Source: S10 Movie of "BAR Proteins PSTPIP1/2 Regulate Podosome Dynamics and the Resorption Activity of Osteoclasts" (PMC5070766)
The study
The authors use osteoclasts, multinucleated bone-digesting cells, differentiated with RANKL from mouse Raw264.7 cells. They deplete the membrane-scaffolding proteins PSTPIP1 and PSTPIP2, or proteins that bind them, and examine podosomes (F-actin-rich adhesion structures) and sealing zones (F-actin-rich structures formed from condensed podosomes on bone-like surfaces).

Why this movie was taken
It belongs to a set comparing control osteoclasts with osteoclasts depleted of a tyrosine phosphatase. Here the cells were treated with siRNA against PTPN22 and plated on hydroxyapatite-coated, bone-mimicking discs. They were infected 24 h later with adenovirus encoding the mRFP-tagged actin-binding domain of ezrin, and filmed after 32 h. The single greyscale channel shows this F-actin reporter; brighter means more label. One panel, widefield time-lapse, 1 frame per min (100 ms exposure), 30 frames, about 30 min. No clock or scale bar is visible in the frames supplied; the scale is not given.

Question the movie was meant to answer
In an osteoclast depleted of PTPN22, what F-actin structures are present, and how do their number, size, shape and position behave over time?

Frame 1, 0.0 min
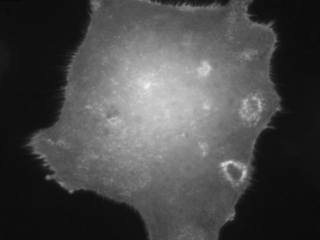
This osteoclast, a multinucleated cell made by fusion of macrophage-like precursors, has built several small, separate F-actin assemblies on its mineral-like substrate rather than one large sealing zone. The units are podosomes: Arp2/3-nucleated actin cores surrounded by integrins and a looser actin cloud, each typically lasting only minutes. In osteoclasts on bone, podosomes condense into a sealing zone that encloses the patch where acid and proteases are secreted. Rings can expand or move because podosomes form on one side and disassemble on the other. PTPN22 is a PEST-family tyrosine phosphatase, a family that binds PSTPIP F-BAR proteins and opposes Src-type kinases, so its depletion might alter this turnover.

The ezrin actin-binding reporter shows assemblies that differ in organisation. A dense, continuous ring with an actin-poor centre lies against one cell margin; nearby, a looser ring still resolves into podosome-like dots; farther inward are a compact cluster and fainter patches. These could be stages of assembly or of decay, which a single frame cannot distinguish. The edge bears fine actin spikes, either filopodia or retraction fibres. The central haze probably reflects the thicker cell body and unbound reporter, so weak podosomes there may be hidden.

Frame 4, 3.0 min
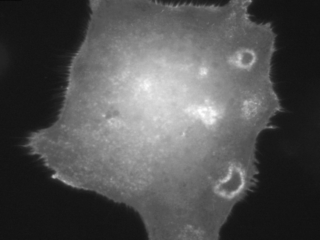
The osteoclast is building and dismantling its actin assemblies at the same time, each on its own schedule. This settles part of the earlier ambiguity. The faint patch near the upper right margin was nascent: it condenses into a cluster by 1 min, then opens into a ring with an actin-poor centre by 2-3 min, probably because central podosomes disassemble while new ones form around them. The loose, dotted ring was in decline, shrinking and breaking into dim dots, and the compact inner cluster also shrinks. Between them, a weak spot grows into a large, dense mass.

The marginal ring is remodelled rather than simply carried along. Its inward wall breaks into dots as actin appears across the former centre, and by 3 min a continuous, kidney-shaped ring has extended along the cell edge. Local podosome turnover, with new cores forming on one side as old ones are lost, fits this better than sliding of an intact ring. Without the control, none of this can be assigned to PTPN22 loss.

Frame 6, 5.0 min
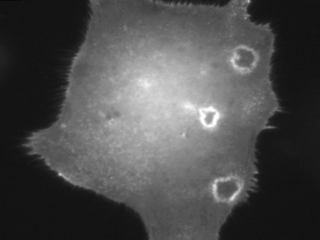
The osteoclast repeats the cluster-to-ring transition at a second site, which suggests a shared assembly programme here. The dense inner mass hollows out by 4 min and becomes a small, sharply bounded ring by 5 min, leaving a short actin tail toward the cell centre. Its central podosomes have probably disassembled while cores in the surrounding wall persist or are replaced. The upper ring, a few minutes older, shows what follows: its radius grows by about 40% in 2 min while its wall keeps a similar thickness and dims slightly. That is expected if podosomes form on the outer side and are lost on the inner side.

The marginal ring loses its upper arm, which breaks into dots at 4 min and is gone by 5 min, while its inward side advances, leaving a rounder ring. This again favours local turnover over sliding. Meanwhile the old dotted ring fades to sparse dots and the compact cluster nearly disappears. Most of the cell outline stays still, so whole-cell migration does not explain these changes; only the edge beside the marginal ring pushes out slightly, so ring and edge may be linked there.

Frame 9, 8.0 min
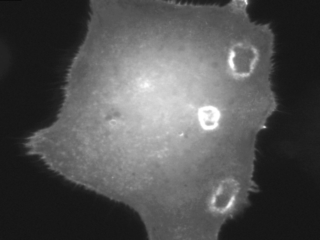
The osteoclast keeps all three rings but now remodels each differently, so a ring does not simply hollow and expand. The middle ring strengthens first: it widens slightly, and its wall brightens to the display limit and closes into a smooth, dense band by 7 min as its actin tail fades, suggesting that podosome assembly outpaces loss. Then, within one minute, actin reappears in its cleared centre. New cores probably nucleate there, although actin above the ring could also contribute in widefield.

The upper ring widens more slowly and lengthens, while its inward wall brightens, so turnover is uneven around its circumference. The marginal ring extends toward the cell's lower edge; its upper part gains internal actin at 7 min, then dims into dots, leaving a narrower ring by 8 min. Assembly at one end with loss at the other fits this shift. The cell edge beside the ring's advancing end bulges outward over the same minutes, by about a quarter of the ring's length, so ring assembly and local protrusion may be coupled; the film does not show which leads. By contrast, the right margin draws in as the old dotted ring beside it dissolves. Faint dots gathering between the cell centre and the lower neck may be a new cluster, but this is uncertain.

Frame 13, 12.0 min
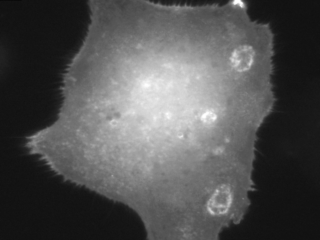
The osteoclast now shrinks two rings from the inside, reversing their earlier expansion. The middle ring's wall thickens inward and nearly fills its centre by 10 min; the whole structure then contracts, dims and breaks into a small dotted cluster by 12 min. The infilling seen at 8 min was therefore the start of its collapse, with podosome loss probably overtaking new assembly. Bleaching is unlikely, since the cell body stays bright.

The upper ring follows a different route: actin extends from its inward wall across the cleared centre at 9-10 min, then a smaller ring closes there while the old lower wall fades outside it. New cores inside and loss outside explain this better than contraction of an intact band. The marginal ring persists, but an actin bar crosses it by 12 min, possibly starting a similar rebuild.

Two faint clusters appear between the middle and marginal rings, probably new podosome groups. The candidate dots noted at 8 min did not consolidate.

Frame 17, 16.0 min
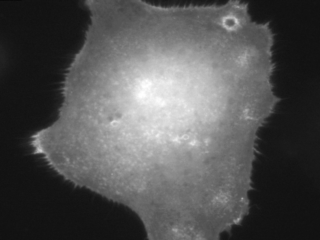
The osteoclast dismantles all three established rings while building a new one, so its actin assemblies are being replaced rather than maturing into a lasting sealing zone. The middle remnant is gone by 14 min. The marginal ring loses its outer lower wall as the crossbar becomes part of a smaller ring at 14 min, supporting the suspected rebuild, but that ring then infills and breaks into faint dots. The upper ring also shrinks into a dotted patch. Collapse thus follows similar steps at separate sites, probably because podosome loss overtakes renewal.

Near the upper margin, a faint patch at 13 min becomes a weak ring by 14 min and a dense, sharply bounded one by 16 min. Just outside it, a very dense actin cap at the tip of a short cell process draws back slightly and disperses by 16 min, as in a withdrawing extension. Actin freed by this cap or by the dying rings might feed the new ring, but the timing alone cannot show this. The two faint clusters noted at 12 min dispersed, so they were abortive. Other small groups appear below the cell centre, near the right margin and in the lower neck; none has yet formed a large ring. One below the centre is a tiny ring beside a dark, round spot where actin has been bright since the start, so it may be actin around a vesicle.

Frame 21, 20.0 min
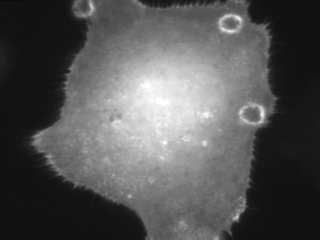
The osteoclast has entered a new round of ring building, now at its periphery, while the remnants of the earlier rings dissolve. The small group near the right margin becomes a ragged ring by 17 min without first packing into a dense mass, so a compact cluster is not an obligatory stage. It closes by 18 min, then widens and strengthens, most strongly on its margin-facing side, where podosome assembly probably most exceeds loss.

The upper ring's radius grows by about half around a nearly fixed centre, and the ring becomes oval. Its wall stays dense and equally thick, so new podosomes must be added as its circumference grows; simple stretching would thin it. At the upper left margin, the cell edge begins to bulge with a faint actin patch at its base at 17-18 min, and an actin arc then surrounds the bulge by 19-20 min. It is probably a third ring, but its upper part lies outside the field. Its outer wall runs along the bulging edge, so ring growth and membrane protrusion are coupled there, or part of the arc is a marginal ruffle.

Below the cell centre, the tiny ring keeps its size and is less distinct by 20 min, while neighbouring spots come and go. It lies beside the same dark, round spot, so it is more likely actin around a vesicle than a podosome ring that failed to grow.

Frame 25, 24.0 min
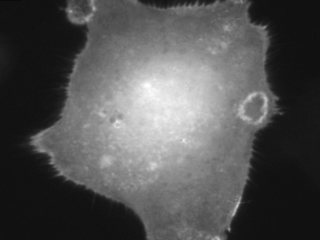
The osteoclast dismantles its upper ring within about two minutes while the other two peripheral rings keep growing, so ring lifetime is set locally rather than by a cell-wide switch. Actin crosses the upper ring's cleared centre at 21 min, and by 22 min the wall has broken into dots that then fade over a wider area, mainly toward the cell centre. Infilling again precedes collapse, but here the ring fragments near full size, so shrinkage is not a required step. Podosome renewal has probably failed around the whole wall.

The right-margin ring widens and lengthens along the cell edge, its inward wall becoming looser and more dotted, consistent with uneven podosome turnover. The margin beside it, which drew in as the old dotted ring dissolved, now bulges outward again, so protrusion follows the presence of a ring here. The upper left ring also bulges farther outward, while its wall grows patchier and actin strands cross its interior, perhaps an early sign of infilling.

Below the cell centre, the tiny ring is reduced to a bright spot with a dim ring beside it, and its neighbours disperse. Near the lower neck, where the earlier marginal ring has gone, an actin patch becomes a thin band as the edge draws in, probably a marginal bundle. A faint new cluster persists toward the lower left.

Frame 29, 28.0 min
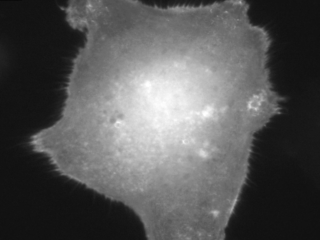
The osteoclast now breaks down its last two large rings while starting new podosome groups, so a third round of assembly may be beginning. The right-margin ring fails unevenly: by 25 min actin fills its lower half as the inward wall loosens, leaving only a margin-facing arc and ragged patches by 26-27 min. A much smaller ring occupies the old footprint at 28 min, either rebuilt from new cores or reorganised from surviving ones. The upper left ring infills and disperses into ragged actin by 27-28 min, yet the cell bulge it formed in stays extended, so the protrusion outlasts the ring there. All three second-round rings lasted roughly 8 min. The first-round rings ranged from about 8 min (middle) to at least 13 min (marginal), so age alone does not set when a ring collapses; local conditions must matter too.

Two clusters brighten right of the cell centre from 26-27 min, and a third appears in the lower neck at 28 min, while the lower-left groups fade. Whether these new clusters will open into rings is unknown. The tiny ring below the centre is distinct again at its usual size, as expected for actin around a vesicle.

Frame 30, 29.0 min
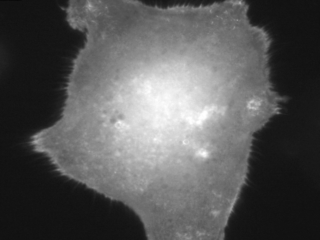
The osteoclast is enlarging two of its new podosome groups, so a third round of assembly is under way as the second ends. The upper group right of the cell centre spreads within one minute from a compact spot into an irregular band reaching toward the right margin. Its growth along a line suggests that new cores are nucleating beside existing ones, perhaps over podosomes already scattered there. The lower group becomes brighter and denser; neither has yet cleared its centre. The lower-neck cluster fades instead, so growth again depends on local conditions.

The small right-margin ring contracts slightly and its wall blurs, favouring continued decline over a rebuild, although one minute cannot settle this. The tiny ring below the centre keeps its size, which fits actin around a vesicle better than an expanding podosome ring.

Over the whole film, this PTPN22-depleted cell repeatedly makes small, short-lived rings, none longer than about a fifth of the cell's width, and none fuse. In a control cell from the same study (S8 Movie), small rings fuse and expand into one spanning about half the cell's width, although that ring later breaks up too. The contrast fits impaired ring growth, but these are single cells, so it cannot yet be assigned to PTPN22 loss.

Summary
This osteoclast builds podosome-based actin rings locally and transiently, probably through podosome assembly on one side of the wall and loss on the other. At 0 min it has a dense marginal ring, a decaying dotted ring and several clusters. By 5 min two clusters have opened into rings, giving three distinct rings, which remodel independently. Most of the cell outline stays still, but the edge beside marginal rings bulges and withdraws. Actin then refills the ring centres: the middle ring collapses by 12-14 min, and the upper and marginal rings are dotted remnants by 16 min. A dense actin cap at the upper margin also disperses by 16 min. A second round begins with a new upper ring (14-16 min), followed by rings at the right margin (17-18 min) and upper left margin (19-20 min; partly outside the field). These widen, then break down at staggered times: the upper ring by 22 min, the right-margin ring by 26-27 min and the upper left ring by 27-28 min. At 29 min a small, blurred ring remains at the right margin, while two growing clusters suggest a third round. Podosome renewal probably fails locally each time; individual podosomes were not tracked.

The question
The movie answers the descriptive question clearly for this one cell. The F-actin structures are podosome-like dots, clusters, small rings, a few tiny persistent rings and marginal spikes; no lasting large sealing zone forms. Up to three large rings coexist (5 and 20 min), falling to one at 16 min. They open from clusters or ragged patches, widen to at most about a fifth of the cell's width, become oval or uneven, and shift by remodelling; none fuse. Most then infill and fragment after roughly 8-14 min (12, 16, 22-28 min). Most lie near margins; the middle ring is more interior. Ring turnover alone is not a depletion effect: sealing zones on bone are normally highly dynamic [PMC1779809], and rings in the study's control movies also reshape and break up. The clearer difference is growth. In control S8, rings fuse into one spanning about half the cell's width, and other controls (S1, S6, S11) also show large rings. Yet S8 keeps a small marginal ring for most of its film, so small rings are not specific to depletion. Attribution to PTPN22 needs more cells and a knockdown check.

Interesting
1. The cell edge follows marginal rings. The lower edge advances beside the marginal ring at 3-9 min, then withdraws after that ring has gone (18-29 min). The right margin draws in as the dotted ring dissolves (3-10 min) and bulges again with its successor (19-24 min). The upper left bulge grows with its ring but outlasts it. Co-movement is clear, causation unknown. The right-margin site was reused, but with one clear case this could be chance. Test: faster imaging of membrane and F-actin, with local photoactivation of Rac at ring-free margins.

2. Central actin precedes most collapses, whether the ring shrinks first (middle) or fragments near full size (upper, 21-22 min). Infilling might divert actin or signal lost contractility. The sequence is fairly sure, causation unknown. Test: TIRF of podosome cores, with acute Arp2/3 or myosin II inhibition.

3. Tiny rings persist while large ones cycle. One lies beside two dark, vacuole-like spots from 0 to 29 min. Another, below the centre, begins as an actin spot beside a dark, round spot at 0 min, is a ring by 16 min and remains at 29 min. They are probably actin around vesicles; confidence is moderate. Test: confocal imaging with endosomal markers and fluorescent dextran.

